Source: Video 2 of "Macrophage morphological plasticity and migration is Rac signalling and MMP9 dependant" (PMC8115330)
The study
The authors film macrophages in the aorta-gonad-mesonephros (AGM) region of the trunk of living zebrafish embryos, sort their shapes (round, amoeboid, star-like, elongated), and test what Rac signalling and matrix metalloproteinases do in their shape and migration.

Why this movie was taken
It compares two Tg(mpeg1:mCherry) embryos at about 46 hours post fertilisation, with macrophages labelled by mCherry. Top panel ("Control"): DMSO-treated. Bottom panel ("Rac inh"): treated with the Rac inhibitor NSC23766 (50 µM) from 25 hours post fertilisation. Colour does not show different markers: it codes depth, so a colour change means a change of z-position. The colour-to-depth key is not given in the frames. Thin white outlines appear to mark cell shapes and positions in the first frame and stay fixed for reference. Lateral view, rostral to the left. Confocal stacks (1 µm z-interval) every minute for 60 min; clock in hours:minutes, 00:00 to 00:59. Scale bar 30 µm.

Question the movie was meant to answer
Does Rac inhibition affect how macrophages move and what shapes they take over an hour, compared with control, and if so how?

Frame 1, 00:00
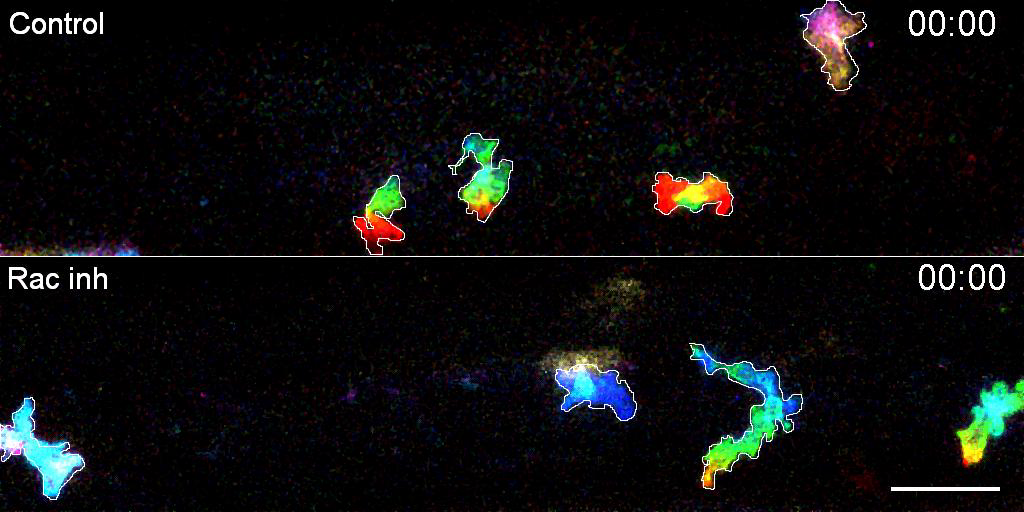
These are embryonic macrophages, migrating through the tissue of the AGM, the trunk region around the dorsal aorta where blood stem cells emerge. A macrophage moves by pushing out actin-driven protrusions, gripping or wedging itself against its surroundings and contracting its rear. Rac normally promotes the branched actin that builds broad protrusions, while Rho-driven contractility favours rounder, blebbing movement; this balance is known mainly from other work. NSC23766 blocks Rac activation by some of its exchange factors, so inhibition may be partial, and after about 21 hours of exposure these cells may have adapted.

Both embryos hold only a few, well-separated macrophages. The four outlined control cells are fairly compact, roughly 20–25 µm long, with lobes and short projections; several span more than one depth, so they extend through the tissue in three dimensions. The treated macrophages have not simply rounded up: one is a lobed body, the most rostral is branched, another is cut off by the caudal edge, and one is drawn out into a bent strand about 40 µm from tip to tip but roughly 60 µm along its bend, about twice the length of the control cells. Rac-inhibited cells therefore can still carry very long extensions, though whether these are advancing protrusions or poorly retracted tails cannot be told yet. With so few cells, and no movement seen, the difference is only suggestive; the fixed outlines will show who moves.

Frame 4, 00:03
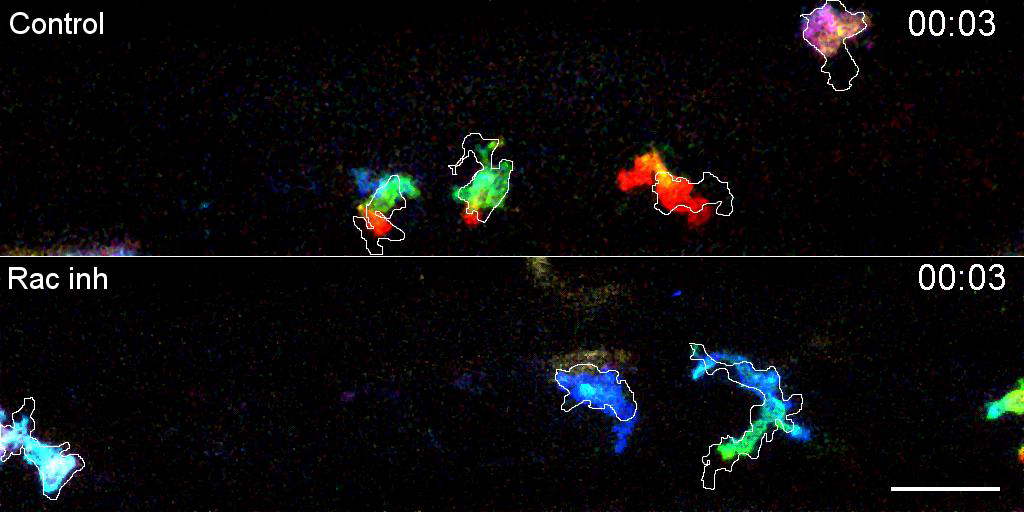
Macrophages in both embryos are remodelling within minutes, but so far only a control cell clearly couples protrusion to movement of its body. The most active control macrophage pushed out a narrow lobe within a minute, then withdrew its opposite end as the front advanced rostrally by about 10 µm, roughly 3 µm/min. It probably moved by anchoring or wedging the front while actomyosin contracted the rear. The other control cells remodelled more locally: the most caudal pulled in its tail, and the most rostral grew a process at a different depth while withdrawing its far end.

The treated macrophages still extend and retract. The lobed cell grew a process about 8 µm long while its body largely stayed put; the strand lost a similar length from one tip and grew short side projections, its bend barely shifting. A third treated cell drew its rostral-ventral arm back by about 8 µm and mostly left view at the caudal edge, so whether its body moved cannot be judged. The inhibitor therefore does not abolish protrusion or retraction, perhaps because residual Rac or Cdc42-driven actin persists. Reduced coupling to body movement is only a possibility after three minutes.

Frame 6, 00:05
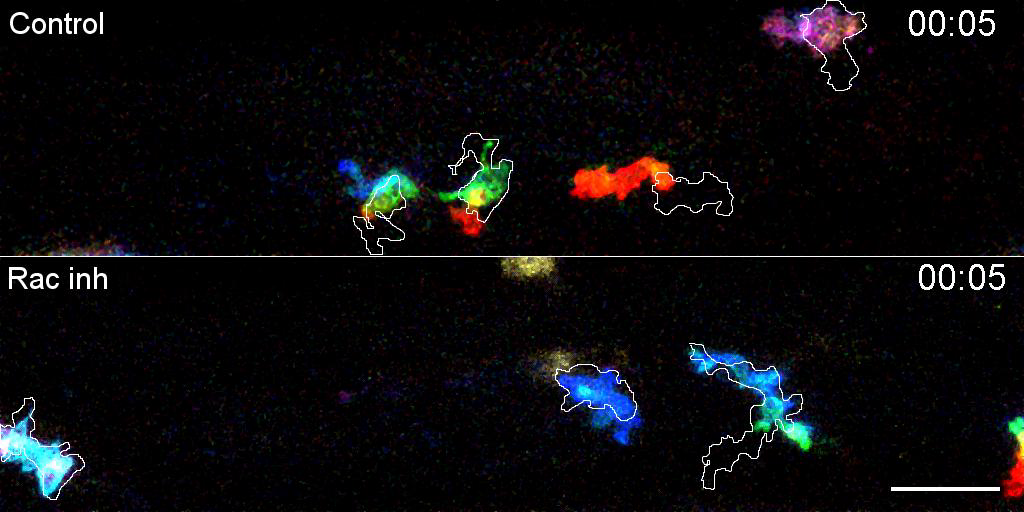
The leading control macrophage has carried its whole body forward, apparently by squeezing through a narrow passage. At 00:04 its front swelled into a lobe joined to the rear by a thin bridge at another depth; a minute later the rear mass had followed, leaving an elongated cell displaced about 20 µm rostrally since the start, roughly 4 µm/min. Its contents, probably including the nucleus, were likely pulled or pushed forward by actomyosin, though going around an obstacle would look similar. The most caudal control cell extended a rostral lobe about 10 µm long, and the middle one sent a thin process toward its rostral neighbour, with both bodies lagging.

The treated strand-like macrophage withdrew nearly all of one long arm while its opposite projection thickened, leaving a straighter cell. This argues against a general failure to retract. Its main body barely shifted, and the lobed cell, having formed a second lobe, also stayed put. Weak coupling of protrusion to translocation remains plausible, but individual variation could explain it.

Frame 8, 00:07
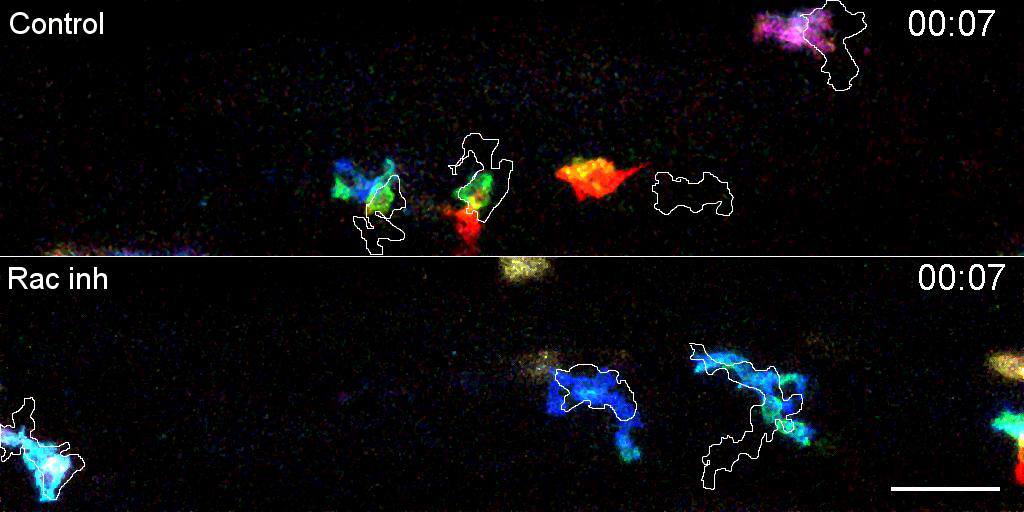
The control macrophages are now pulling in their rears. The leader's front gained only about 5 µm in two minutes, while its long rear collapsed into the body, leaving a compact cell with a thin, tapering tail. Rear actomyosin contraction is the likely cause, the tail being perhaps the last attachment to let go. The most caudal control cell, whose body had lagged, now also withdrew its rear by about 8 µm, so a second control cell couples protrusion to rostral movement. The middle cell lost its thin processes and shrank at its original depth while its lobe at another depth lengthened, as if shifting its contents that way.

The treated lobed macrophage instead extended at opposite ends: a narrow-necked caudal process, and a short rostral lobe by 00:07, with the body between them unmoved. Competing fronts, perhaps from weakened polarity, could explain this, but so could ordinary scanning. The strand grew a side projection without moving. However, another treated cell extended rostrally into view from the caudal edge, so inhibited cells may not all be stationary.

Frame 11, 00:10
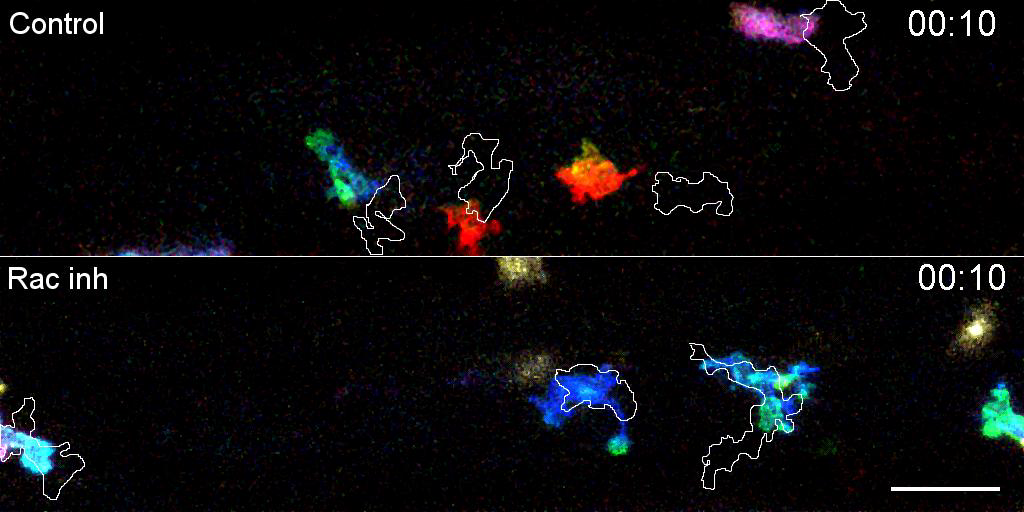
Both embryos now contain moving macrophages, which weakens the idea that Rac inhibition generally uncouples protrusion from body movement. In the control, the most rostral cell withdrew its rear lobe within a minute, then pushed a lobe about 10 µm dorsally and rostrally. That order suggests rear contraction helped drive the front. The middle cell drained completely into its ventral lobe at another depth, and the most caudal crept about 6 µm rostrally. The former leader paused; its tail lengthened, then shortened.

Among treated cells, the most rostral pulled in its caudal end and shifted rostrally, while one at the caudal edge entered fully within a minute, then rounded and moved several micrometres dorsally. The lobed cell and the strand still remodelled in place, the former keeping opposed processes, one now a thin neck with a bulb.

The separate bodies seen in line only at 00:08 were probably one or more labelled cells carried in the blood, not crawling macrophages.

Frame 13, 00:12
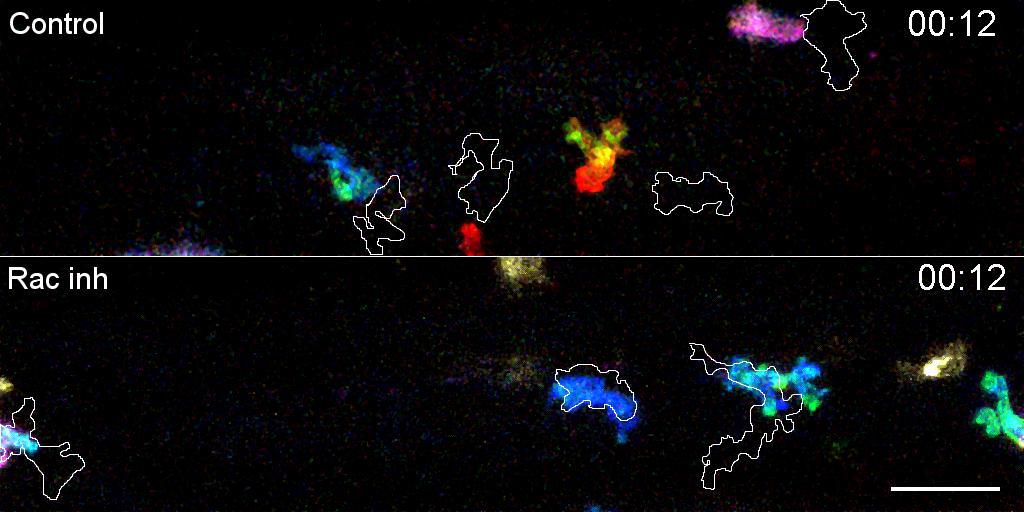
The fastest body movement of the interval belongs to a treated cell, but at about 10 µm in one minute it is two to three times quicker than any crawling neighbour, so flow or a loose cell drifting may carry it. The cell that entered from the caudal edge stretched ventrally at 00:11, and by 00:12 its body had shifted rostrally and ventrally, with a faint process ahead. Better evidence that Rac inhibition does not stop translocation comes from the most rostral treated macrophage, which kept drawing in its caudal end, by about 7 µm in two to three minutes, as it moved steadily out of view.

The former control leader ended its pause by sending a process dorsally to another depth, then forking it as its original body shrank. Its contents were probably drawn or squeezed into the new protrusion, much as in the middle cell, which is now leaving view ventrally. The most rostral control cell turned its dorsal lobe into a thin rostral process.

The treated lobed cell withdrew its rostral lobe while its caudal neck thickened and its bulb shrank. Its body is back largely within its starting outline, so its competing extensions cancelled out. The strand lost about 5 µm rostrally, becoming a compact, many-lobed cell. Persistence may therefore differ between individual inhibited cells.

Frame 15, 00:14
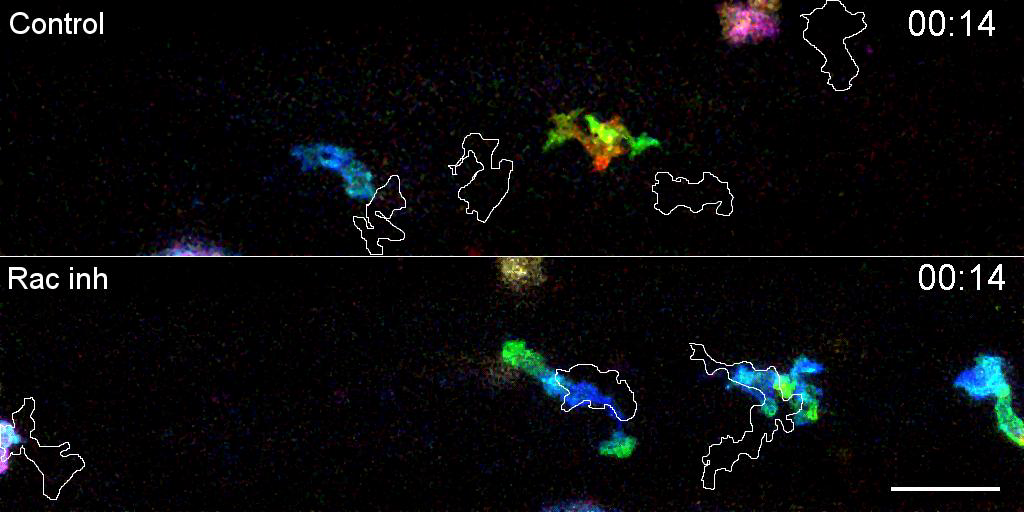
Competing protrusions now appear in a control macrophage too, so they cannot be taken as a sign of Rac inhibition. The former leader moved its contents dorsally out of its original depth, leaving little behind. By 00:14 it was star-like, with arms pointing both rostrally and caudally. The most caudal control cell instead became compact as its rear came in by about 6 µm, although it meets the dorsal edge of the field and part of it may be hidden.

The treated lobed macrophage extended about 15 µm rostrally within two minutes while its caudal bulb enlarged. Its middle thinned, suggesting that its contents were drawn toward both ends. The treated cell at the caudal edge resolved its two branches: the dorsal one broadened at another depth and advanced about 5 µm, while the ventral one withdrew. Its broad front suggests that enough residual Rac, or another actin route, remains. The strand remodelled in place.

The fast treated cell vanished by 00:13, so flow or a change of depth carried it off rather than crawling. The smooth oval seen dorsally only at 00:13 was probably also carried by flow.

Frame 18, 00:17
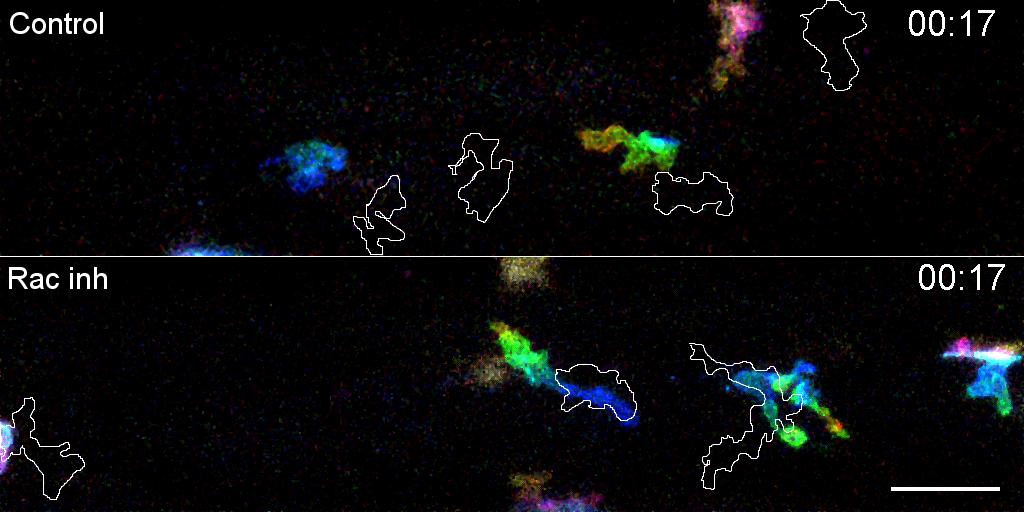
The treated macrophage at the caudal edge is pressing against a straight boundary and spreading along it. Its dorsal tip became a flat, sharp edge at 00:15, and by 00:17 this ran for about 20 µm and spanned several depths. Meanwhile its rostral lobe retracted and its ventral arm shortened. The boundary is probably the wall between aorta and vein: in another movie of this study, where that border is marked, control macrophages flatten along it in the same way. The cell may be forming a thin sheet seen edge-on, although a second cell could contribute. If so, Rac inhibition does not prevent wide spreading, perhaps because the wall supports adhesion.

The former control leader reversed: its rostral arm drew in while its caudal arm lengthened and filled, shifting the body about 8 µm back. Control cells thus also lack fixed direction. The most rostral one withdrew its rear and became compact; the most caudal, previously rounded, extended about 12 µm ventrally.

The treated lobed cell lost its caudal bulb and extended farther rostrally, but its caudal half still occupies its starting outline. The strand grew two ventral processes, each roughly 10 µm, without moving its body.

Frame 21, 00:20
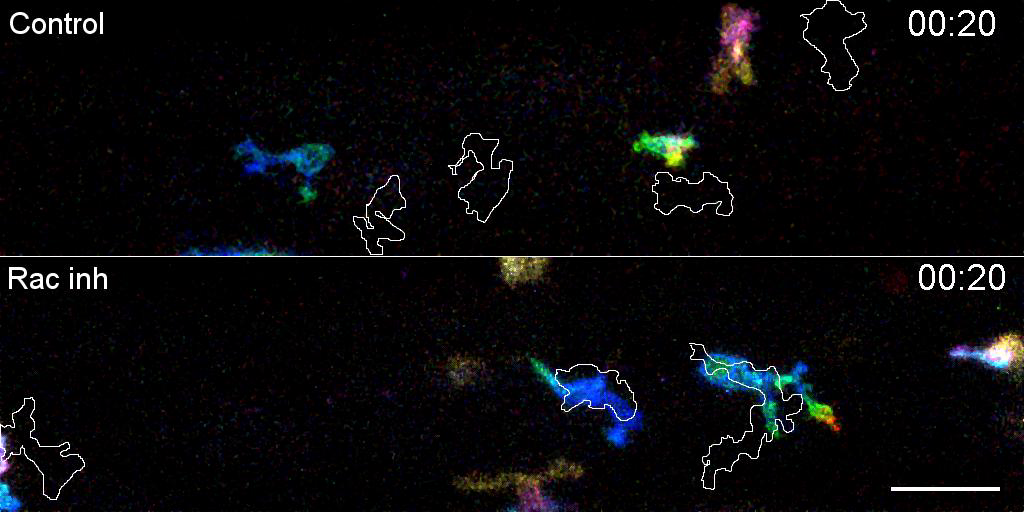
The treated lobed macrophage abandoned its rostral extension, returning its contents to its starting position. The broad lobe drained into a narrow stalk by 00:19 while its tip stayed in place; within the next minute the tip retracted about 10 µm and a short caudal-ventral bud appeared. This order suggests that contents flowed back first, probably by contraction, before the last adhesion or wedged tip let go. Its excursions again cancelled out. The strand withdrew a ventral process and filled a broad rostral lobe, gaining about 8 µm over its starting territory.

The control leader also kept backing up: its rostral arm drew in about 15 µm, its caudal edge advanced about 6 µm, and it became compact. The most rostral control cell instead formed a second rostral lobe across a narrow waist.

The flat spreading at the treated caudal edge was brief: after lengthening at 00:18 it collapsed to a compact body with a tapered process, weakening my thin-sheet reading. Another treated cell at the ventral edge lengthened steadily to roughly 35 µm.

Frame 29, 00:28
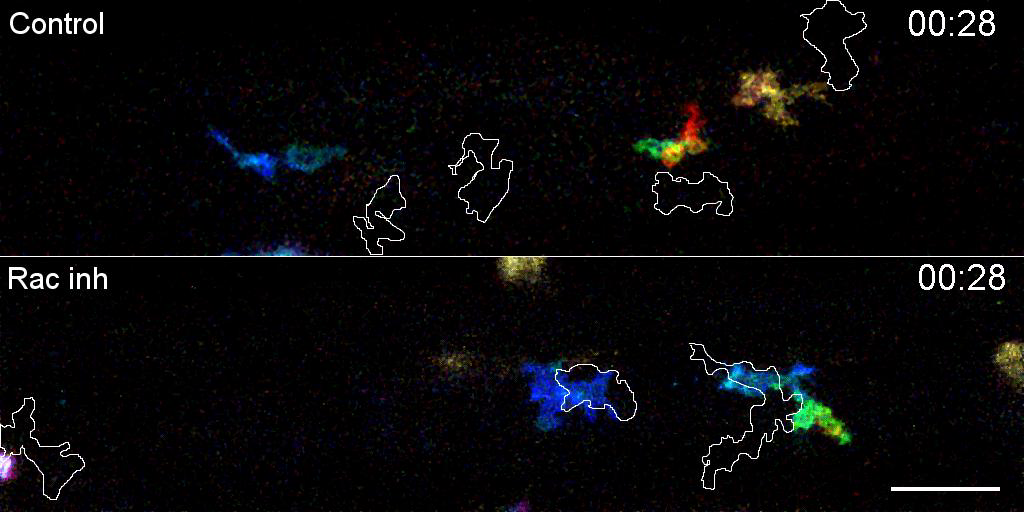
The treated lobed macrophage now couples protrusion to rear withdrawal, giving it its first clear net shift. It broadened rostrally, then withdrew its caudal-ventral process mainly after 00:25, leaving a many-lobed body about 7 µm rostral of its 00:20 position. The treated strand went the opposite way: its caudal process swelled into a lobe at another depth while its rostral end withdrew about 6 µm. Contraction probably pushed contents into that lobe. Inhibited cells can therefore translocate, though slowly here.

The control cells use similar steps. The most rostral filled its thin front process as its rear lobe narrowed. The most caudal drew in its dorsal arm and reversed, its body shifting roughly 15 µm caudally and ventrally toward its starting outline. The former leader extended a dorsal process about 10 µm long while its body stayed put.

A smooth, rounded treated cell crossed rostrally at roughly 10–18 µm/min between 00:23 and 00:27, perhaps rolling along a vessel wall: too fast for ordinary crawling, but slow for free blood flow.

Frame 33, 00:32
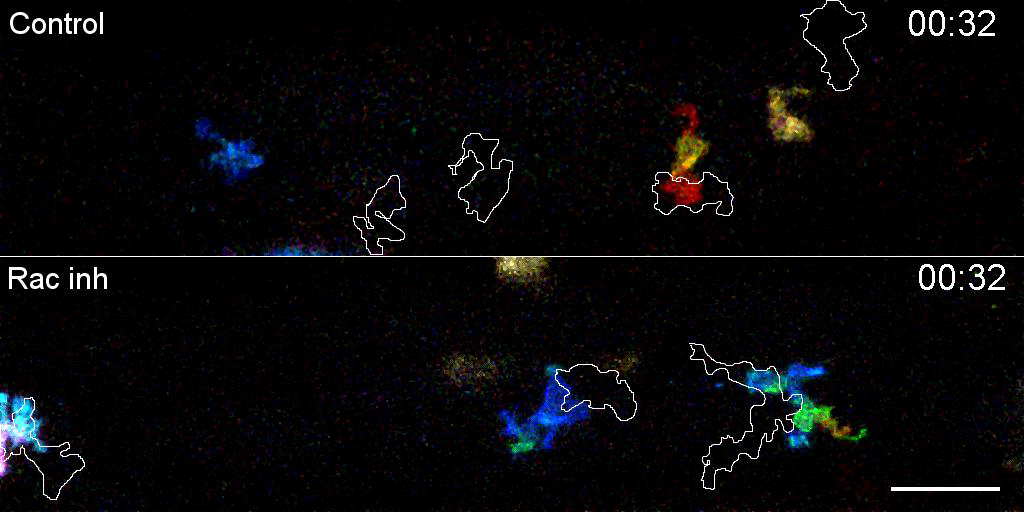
Withdrawal of one arm and filling of another continue to set direction in both embryos, with the larger shifts in the control. The most rostral control cell pulled in its rear lobe by about 20 µm in four minutes while its front gained only about 3 µm, so contraction mainly compacted it. The most caudal kept a thin caudal process until 00:31, then withdrew it as its contents filled a ventral lobe, shifting the body about 11 µm. The former leader withdrew its rostral arm, then within a minute pushed a broad lobe about 10 µm ventrally, back into its starting outline; pressure-driven or actin-driven expansion could both explain this.

The treated lobed cell advanced rostrally and ventrally while its caudal side withdrew about 8 µm, taking its body mostly off its starting outline. This extends its net translocation. The strand drew in its rostral end and grew a thin caudal tip, and the most rostral treated cell re-entered view.

The bright control cell seen only at 00:30 was probably carried by flow.

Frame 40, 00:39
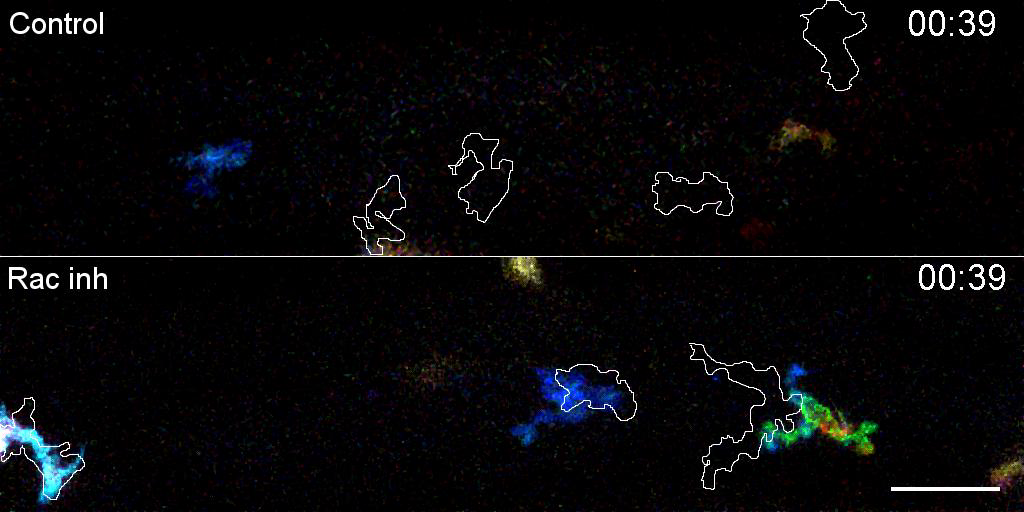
Both embryos move cells by emptying one arm into another, but the former control leader makes the clearest sustained run. It withdrew its dorsal arm by 00:34, sent a process caudally and ventrally, then moved its body along that path, about 20 µm in seven minutes. Its growing dimness probably means it is leaving the imaged depth. The most caudal control cell extended a caudal process and shifted several micrometres. The most rostral one grew and withdrew processes with little net movement now, but its earlier moves have carried it about 45 µm from where it began, the farthest of any cell followed.

The treated lobed cell reversed: its rostral-ventral process thinned, then between 00:37 and 00:38 a caudal lobe advanced about 6 µm into its starting outline, cancelling much of its earlier net translocation. The most rostral treated cell drove a broad lobe about 15 µm caudally by 00:36, roughly 4 µm/min, so fast, wide protrusion persists under inhibition. The strand emptied its dorsal lobe as its thin caudal tip thickened, shifting its mass caudally by roughly 15 µm since 00:20. Poorer persistence, rather than failed protrusion, remains possible, though control cells reverse too.

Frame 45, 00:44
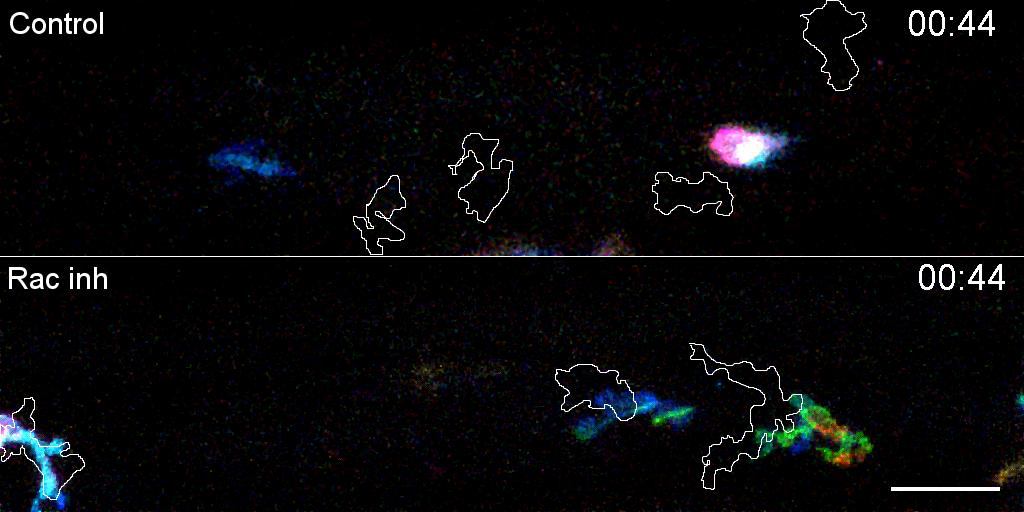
The treated lobed macrophage now makes its clearest coordinated run, which weakens the idea that Rac inhibition leaves protrusion poorly coupled to body movement. It withdrew its rostral-ventral process by 00:41 as a caudal process grew; the body then followed, while the tip reached another depth. Its front and rear both shifted about 17–19 µm in five minutes, near 3.5 µm/min, similar to the best control runs. Rear contraction probably pushed contents into the new front, with residual Rac or another actin route extending it. This continues the earlier reversal, so the cell can persist for several minutes.

The most rostral control cell pulled in its rostral branches and lengthened caudally, shifting about 10 µm as a slender cell. The treated strand lost its dorsal lobe without moving far, and the most rostral treated cell redirected from a caudal to a ventral process.

Two dim caudal control cells faded from view, which limits the comparison. A bright, tapered control cell appeared within the last minute, too suddenly to have crawled in; it was probably delivered by flow, or rose from another depth, and whether it has attached cannot be told yet.

